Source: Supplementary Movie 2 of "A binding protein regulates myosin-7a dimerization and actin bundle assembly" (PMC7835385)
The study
The authors work on Drosophila myosin-7a, an actin-based motor that is a monomer when purified, and on M7BP, a protein picked up in a yeast two-hybrid screen with the myosin's C-terminal FERM domain. They test what M7BP does to the motor using purified proteins and cultured cells.

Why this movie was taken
It is a single-molecule TIRF assay with purified proteins, no cells. Actin filaments (rabbit muscle actin, Alexa-Fluor 647 phalloidin, shown blue) are fixed to a coated coverslip in buffer with ATP. Full-length myosin-7a carries GFP (green); M7BP carries mCherry (red). Top panel, labelled "M7A only": GFP-myosin-7a without M7BP. Bottom panel, labelled "M7A+M7BP": GFP-myosin-7a with M7BP-mCherry. The panels are separate fields recorded under identical conditions. In the merged colours, overlapping signals mix: green plus red gives yellow, and all three give whitish. One frame every 3.6 s for about 10 min; printed clock 0 to 595 s. Scale bar 5 µm.

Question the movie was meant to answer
How does myosin-7a behave on actin filaments over time with and without M7BP, and how do the myosin-7a and M7BP signals relate to each other?

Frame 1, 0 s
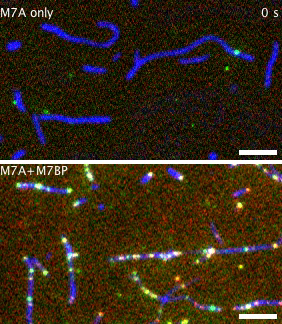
Myosin-7a converts ATP hydrolysis into force on actin: its head binds and releases the filament, while its tail ends in the FERM domain that recruits partners. A lone motor has little chance of walking far, because once its single head detaches nothing holds it to the track. In other work, the myosin-7a tail also folds back onto the head and weakens actin binding in ATP. The assay asks whether M7BP, by engaging the tail, changes this, for instance by opening the motor, pairing two motors, or adding an actin tether.

At the start, myosin-7a alone barely occupies actin: one clear GFP spot sits on a long filament, a few lie at filament edges, and others are off actin, probably stuck to the coverslip. With M7BP, many motors already decorate the filaments, and most GFP spots coincide with M7BP-mCherry, as expected if the two travel as a complex. The match is imperfect: some spots are mostly GFP, others mostly mCherry, which could reflect unlabelled or bleached partners, or M7BP binding actin itself.

Several short filaments carry a bright spot at one end. Motors may have walked there before recording began, since most myosins move toward barbed ends, but a single frame cannot show movement.

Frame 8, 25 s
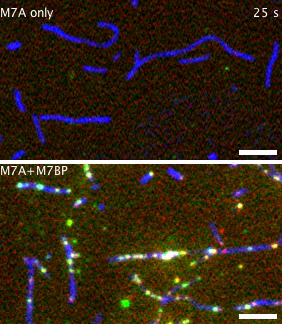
Myosin-7a alone fails to stay on actin in ATP. The motor on the long filament is gone by 3 s without visible travel, and the one beside a short filament lasts until about 18 s, while a glass-bound spot persists throughout. Detachment explains this best, although single-step GFP bleaching would look the same.

With M7BP, the motors walk. On most filaments individual spots shift frame by frame in a shared direction, at roughly 5-17 nm/s, while the actin and glass-bound particles stay still; different filaments carry traffic in different directions, as polar tracks would. Slow stepping without loss implies that another contact holds the complex whenever one head lets go, probably because M7BP pairs or groups motors. In other work, partner-dimerised human myosin-7a moves at about 8-22 nm/s (PMC12125552). On one long filament, GFP and mCherry also build into an intense cluster, mostly between 3 and 14 s. Motors may be walking in and stalling at a filament end or overlap, or a multimer may have landed there.

Some end spots fade, so these ends are not permanent traps. Two bright, GFP-rich spots land off actin, probably myosin-7a aggregates sticking to glass.

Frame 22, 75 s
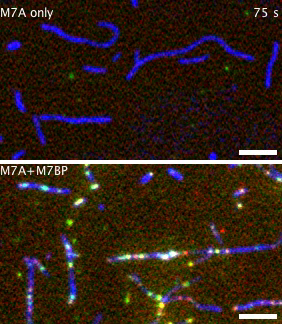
M7BP keeps myosin-7a on actin long enough to walk, while myosin-7a alone leaves its filaments essentially bare. Without M7BP, the few clear GFP spots sit on glass, and a bright one seen at 50 s, off actin, is gone by 57 s, so motor is present in solution but rarely stays on the track.

With M7BP, spots on the upright, upper-left and long filaments continue their one-way travel, so much of the changing pattern is movement as well as exchange. On an upper side filament, GFP and mCherry appear together near the free end at about 47 s and then separate into two spots; the faster has moved about half a micrometre toward the long filament by 75 s, with both labels travelling together. On a lower branch, a mixed complex has already walked to the tip by about 25 s and is held there, which suggests that motors can pause where their track ends.

The large cluster persists but is dimmer by 75 s, from net dissociation, bleaching or both. Beside it, a mixed spot becomes mCherry-rich; GFP bleaching, motor loss or exchange of partners could explain this. One GFP-rich aggregate leaves the glass by 32 s.

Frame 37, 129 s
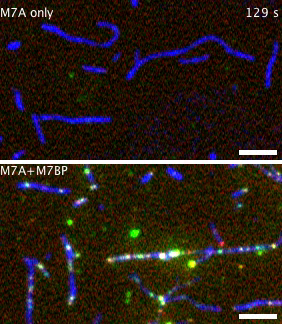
Myosin-7a with M7BP keeps loading onto actin and walking along it, while the motor alone still leaves its filaments nearly bare. Without M7BP, a bright GFP particle touches down off actin at 86 s and is gone by 93 s, so motor reaches the surface without engaging the track.

With M7BP, new mixed spots land on the sparsely occupied stretch of the long filament at about 79-87 s and then advance together toward its far end at about 9-12 nm/s; landing followed by travel in both labels shows that motor and M7BP move as one complex. On the upper side filament the faster complex nears the long filament by about 118 s, after covering about 1.5 µm.

The complex held at the lower branch's tip abruptly brightens in both GFP and mCherry between 94 and 97 s. Such a jump suggests a preformed multimer joining it rather than single complexes accumulating. The large cluster brightens again by 111 s, so its earlier dimming was not just irreversible bleaching. One spot on a tiny filament loses mCherry by about 101 s but keeps GFP, through bleaching or M7BP leaving. An mCherry-rich spot appears where the side filament meets the long one at 129 s, possibly M7BP with unlabelled or bleached motor.

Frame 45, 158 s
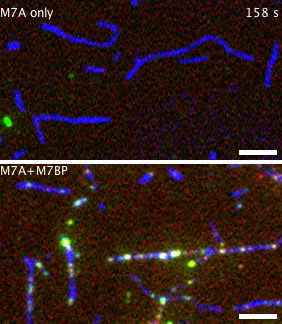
With M7BP, myosin-7a still arrives on actin both in large packets and as smaller complexes. Between 148 and 151 s, one end of an upright filament abruptly gains a large GFP-rich cluster that also carries mCherry and holds through 158 s. No comparable pool lay on that filament beforehand, so a preformed multimer landing there explains this better than single motors walking in. A GFP particle sat beside the filament at 148 s and could be the source, but its path is not resolved. Other bright GFP particles come and go within a frame or two, even where they touch a filament, so particle size alone does not secure attachment. Smaller complexes meanwhile continue their one-way walk along the long filament.

The mCherry-rich end spot seen at 129 s is mixed by 133 s. That gain of GFP cannot be bleaching; motor probably joined M7BP, or a new complex replaced it.

Without M7BP, a GFP spot on the hooked filament at 140 s is gone by 144 s. A much fainter spot on the horizontal filament, which has sat still since the first seconds, disappears at about the same time. A lone motor, or one caught on the glass beneath, can therefore linger occasionally, but it does not walk.

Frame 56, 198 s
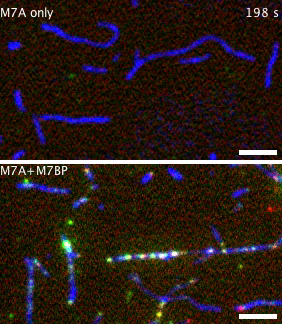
M7BP-bound assemblies can walk for a minute or more, and can also be held and then leave as a unit. The cluster on the upright filament advances about 0.4 µm away from the end where it landed by 198 s, at roughly 8 nm/s, in the same direction as the smaller spots ahead of it. A large assembly can therefore still move, so size alone does not jam these motors.

The mixed complex at the lower branch's tip, held there since about 25 s and enlarged at 97 s, stays steady until 184 s and is gone by 191 s. GFP and mCherry vanish within a frame of each other, so release of one assembly explains this better than bleaching or motors leaving one by one.

On the long filament, mixed signal creeps to the far left end, at about 3 nm/s, whereas spots on the stretch beyond the thick region travel the opposite way. The thick stretch probably contains overlapping filaments of opposite polarity. The large cluster there resolves into a row of spots. Where the lower branch joins, a mixed spot appears by 166 s and stays.

Without M7BP, the glass-bound particle leaves by 166 s and filaments remain essentially bare.

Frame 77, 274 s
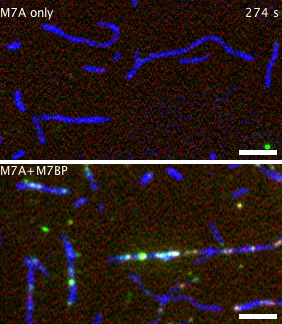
M7BP-containing assemblies continue to land, walk and release actin. The large cluster on the upright filament has moved about half a micrometre by 209 s and is gone by 213 s; its GFP and mCherry are lost together, favouring release as a unit partway along the track. About 10 s later, a modest mixed spot within the long filament's row abruptly becomes a bright, GFP-rich cluster. A multimer probably landed there, though transfer between the filaments cannot be traced. Unlike most complexes, this one stays put through 274 s, perhaps because heads on oppositely oriented filaments in the thick stretch pull against each other, or because it touches glass.

A bright mixed complex lands on the lower-right filament at about 200 s and walks toward its near end. The long filament's far left end empties by about 242 s, after its complex had crept there, so the end held it only temporarily. A new GFP-rich spot lands on the upright filament at about 267 s.

Without M7BP, a GFP particle touches a filament end at 209 s but is gone by the next frame, whereas another on glass persists from 220 s. Bleaching is therefore a poor general explanation for the bare filaments.

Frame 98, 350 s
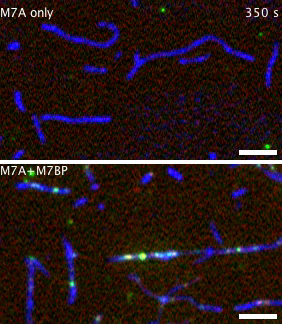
Myosin-7a with M7BP keeps landing and walking on actin, although a few assemblies are fixed. On the lower-right filament, the mixed complex that landed at about 200 s has walked about 0.7 µm and disappears from the end it was approaching between 325 and 328 s, with both labels lost together. Running out of track could explain this, although release at the end for another reason is possible.

The upright filament's GFP-rich spot advances about 0.3 µm by 350 s. On the long filament's far stretch, a GFP-rich spot lands at 292 s and moves off toward the far end, and on the upper-left filament one lands between 314 and 317 s and also starts to creep. Each first appears abruptly, so landing, not a shift from a neighbour, brought it there. The long filament's bright cluster meanwhile stays fixed, and a mixed spot beside it brightens.

Other contacts are shorter: a GFP-rich spot on a side branch lasts from about 310 s to less than 350 s, and a tiny filament at the field's edge gains GFP by 310 s and is clearly mixed by 332 s.

Without M7BP, one GFP particle remains on glass throughout and others touch down briefly, yet filaments stay essentially bare.

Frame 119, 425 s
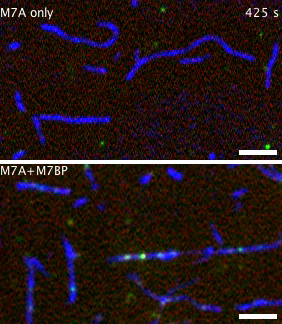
Myosin-7a with M7BP keeps walking, even as the signal on actin falls. On the upright filament, the GFP-rich spot moves toward the nearer (lower) end, covering roughly 0.5 µm in 75 s, while the filament and the long filament's bright cluster stay in place. That is about 6-7 nm/s and fits a complex taking many slow steps with one head attached while another rebinds, probably because M7BP pairs or groups motors. The track is unbroken and continues the spot's earlier drift, so successive replacement is unlikely. Two complexes on the long filament's far stretch also advance in their usual direction.

Elsewhere, signal declines: the upper-left filament's brightest spot dims by half but is still creeping along, a tiny filament's mixed spot fades gradually, and a GFP-rich particle sits on the upright filament's upper end at 375-389 s but leaves by 400 s. The persistent cluster also dims without moving. Glass-held GFP particles fade too, so bleaching contributes; net dissociation and depletion from solution could add to it.

Without M7BP, a spot on a filament near its end at 411 s is gone by 425 s, again a brief contact.

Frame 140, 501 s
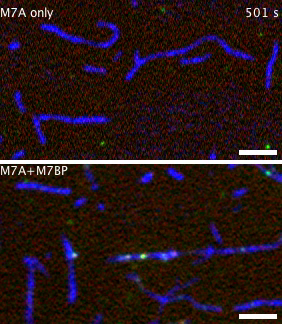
Complexes of myosin-7a and M7BP keep moving and exchanging as the total signal falls further, while myosin-7a alone makes mostly brief contacts. On the upright filament, the GFP-rich complex advances another half micrometre by about 465 s, pauses, and is gone by 487 s while still more than a micrometre short of the lower end. In all it travelled about 1.3 µm after landing near 267 s. Release partway along the track therefore ended this run, not the filament's tip.

Higher up, a weak mixed spot at the kink brightens by 476 s while the lower complex is still present, so the gain is new recruitment rather than its relocation. This spot does not move, perhaps because the kink or the short actin stub there obstructs it.

The long filament's cluster stays put. The upper-left filament's walking spot drops sharply in GFP after 476 s, through bleaching or loss of most of its motors. An mCherry-rich spot on the branched filament at 462 s and a bright GFP-rich particle there at 476 s are both gone by the next views, so neither signal alone ensures retention.

Without M7BP, a GFP particle beside the rightmost filament at 451 s is gone by 476 s, whereas the glass-bound one persists.

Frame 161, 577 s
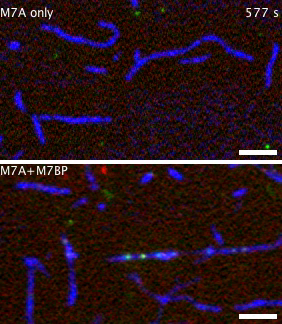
With M7BP, myosin-7a complexes stay on a few sites while much of the remaining actin is sparsely occupied. On the long filament, two neighbouring mixed clusters hold position to 577 s, the GFP-rich one having lasted over 350 s. Such long, stationary binding suggests many heads sharing the load or pulling in opposite directions, or an extra anchor on glass. Further along the same filament, a complex that landed near 292 s is still creeping toward the far end, now at only about 3 nm/s, so walking persists for minutes on accessible actin.

Complexes elsewhere are more labile: the upright filament's kink spot is lost by 512 s, and weak mCherry-rich signal appears toward its upper end by 577 s. At the upper-right edge, a mixed spot lies about 1.5 µm further along its filament at 512 s and is gone by 527 s. That is far faster than any tracked walk, so replacement is more likely than travel.

Without M7BP, a GFP particle stays on the rightmost filament from 512 to 563 s, its brightness fluctuating, and is gone by 577 s. A probable aggregate can thus linger, by multiple heads or glass contact, though it does not visibly move.

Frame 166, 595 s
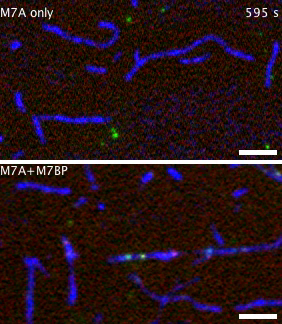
M7BP still holds myosin-7a on actin as recording ends, although fewer sites carry visible signal than at the start. The two neighbouring mixed clusters on the long filament do not move. At the far end of the same thick stretch, a long-held complex whose GFP has already become weak brightens in mCherry by 592 s. M7BP with bleached or unlabelled motor, or M7BP bound directly to actin, could produce such a mismatch. A GFP-rich particle on a short filament at 588 s is gone by 592 s.

Without M7BP, GFP reappears beside the rightmost filament at 581 s, is absent at 584 s and lies on it at 588 s. It returns to the same place, so the earlier particle may be loosely tethered, moving in and out of the TIRF field, rather than released for good; replacement is also possible. A bright particle at 595 s lands off actin.

Overall, M7BP converts a motor that rarely stays on actin into complexes that hold on and walk slowly in one direction, with the two labels moving together. A few assemblies remain fixed, and the declining signal combines unbinding with bleaching.

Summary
Myosin-7a cycles on and off actin as it hydrolyses ATP, so a lone motor is easily lost. Without M7BP, filaments were nearly bare throughout; most contacts lasted seconds, and the few longer ones (a motor until about 18 s, a faint spot until about 141 s, a probable aggregate from 512 to 563 s) did not travel. With M7BP, motor already decorated most filaments at 0 s, usually with M7BP signal, and the complexes walked: spots on most filaments moved in one shared direction, typically at 3-9 nm/s, some for 1-3 µm over minutes, while actin stayed still. Complexes landed, walked and released continually. Large assemblies arrived abruptly (94-97 s, 148-151 s, 220-223 s) and left with both labels nearly together (184-191 s, 209-213 s), suggesting multimers; the one that landed on the upright filament walked about 0.5 µm before leaving. A GFP-rich cluster that appeared by 223 s stayed fixed to 595 s. Visible occupancy fell, clearly by 425 s; glass-held GFP faded too, so bleaching contributes along with any dissociation or depletion.

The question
The movie answers it well for behaviour. M7BP greatly increases myosin-7a on actin (0 and 129 s) and allows slow, directional, processive travel that the motor alone never shows. At 3.6 s per frame a complex advances only about 20 nm between frames, so runs can be followed, for example on the upright filament from 267 to 480 s (about 1.3 µm) and along the long filament's far stretch. Motor and M7BP coincide along the filaments, share the same moving tracks and sometimes arrive or leave together, supporting a shared complex. The match is imperfect, with GFP-rich and mCherry-rich spots, and weakens late as the labels fade. What the movie does not reveal is how M7BP does this: opening the motor, pairing or grouping heads, and tethering remain possible. Nor does it give oligomeric state or show whether M7BP binds actin alone. It shows one field per condition.

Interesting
First, motors walk toward one end of a filament. Some are held there (a lower branch's tip, about 25 to 184 s) and others disappear on reaching it (the lower-right filament, 325-328 s). Most myosins move toward barbed ends, so these are probably barbed ends. I am confident of the direction, less so of the polarity; polarity-marked filaments would test it.

Second, the long filament's GFP-rich cluster stays fixed for over 350 s while complexes walk left at one end of the thick stretch and right beyond it. Heads on overlapping, oppositely oriented filaments may pull against each other, or glass may anchor the cluster. I am confident of the persistence, not the cause. Polarity-marked, suspended filaments and step-bleaching counts would help.

Third, walking tends to slow, from a median near 7 nm/s in the first 75 s to about 3 nm/s by 300-375 s, although the upright filament's complex did not slow. ATP depletion, or survival of slower, larger complexes, could explain it. Confidence is low to moderate; fresh ATP late in the assay would separate these.

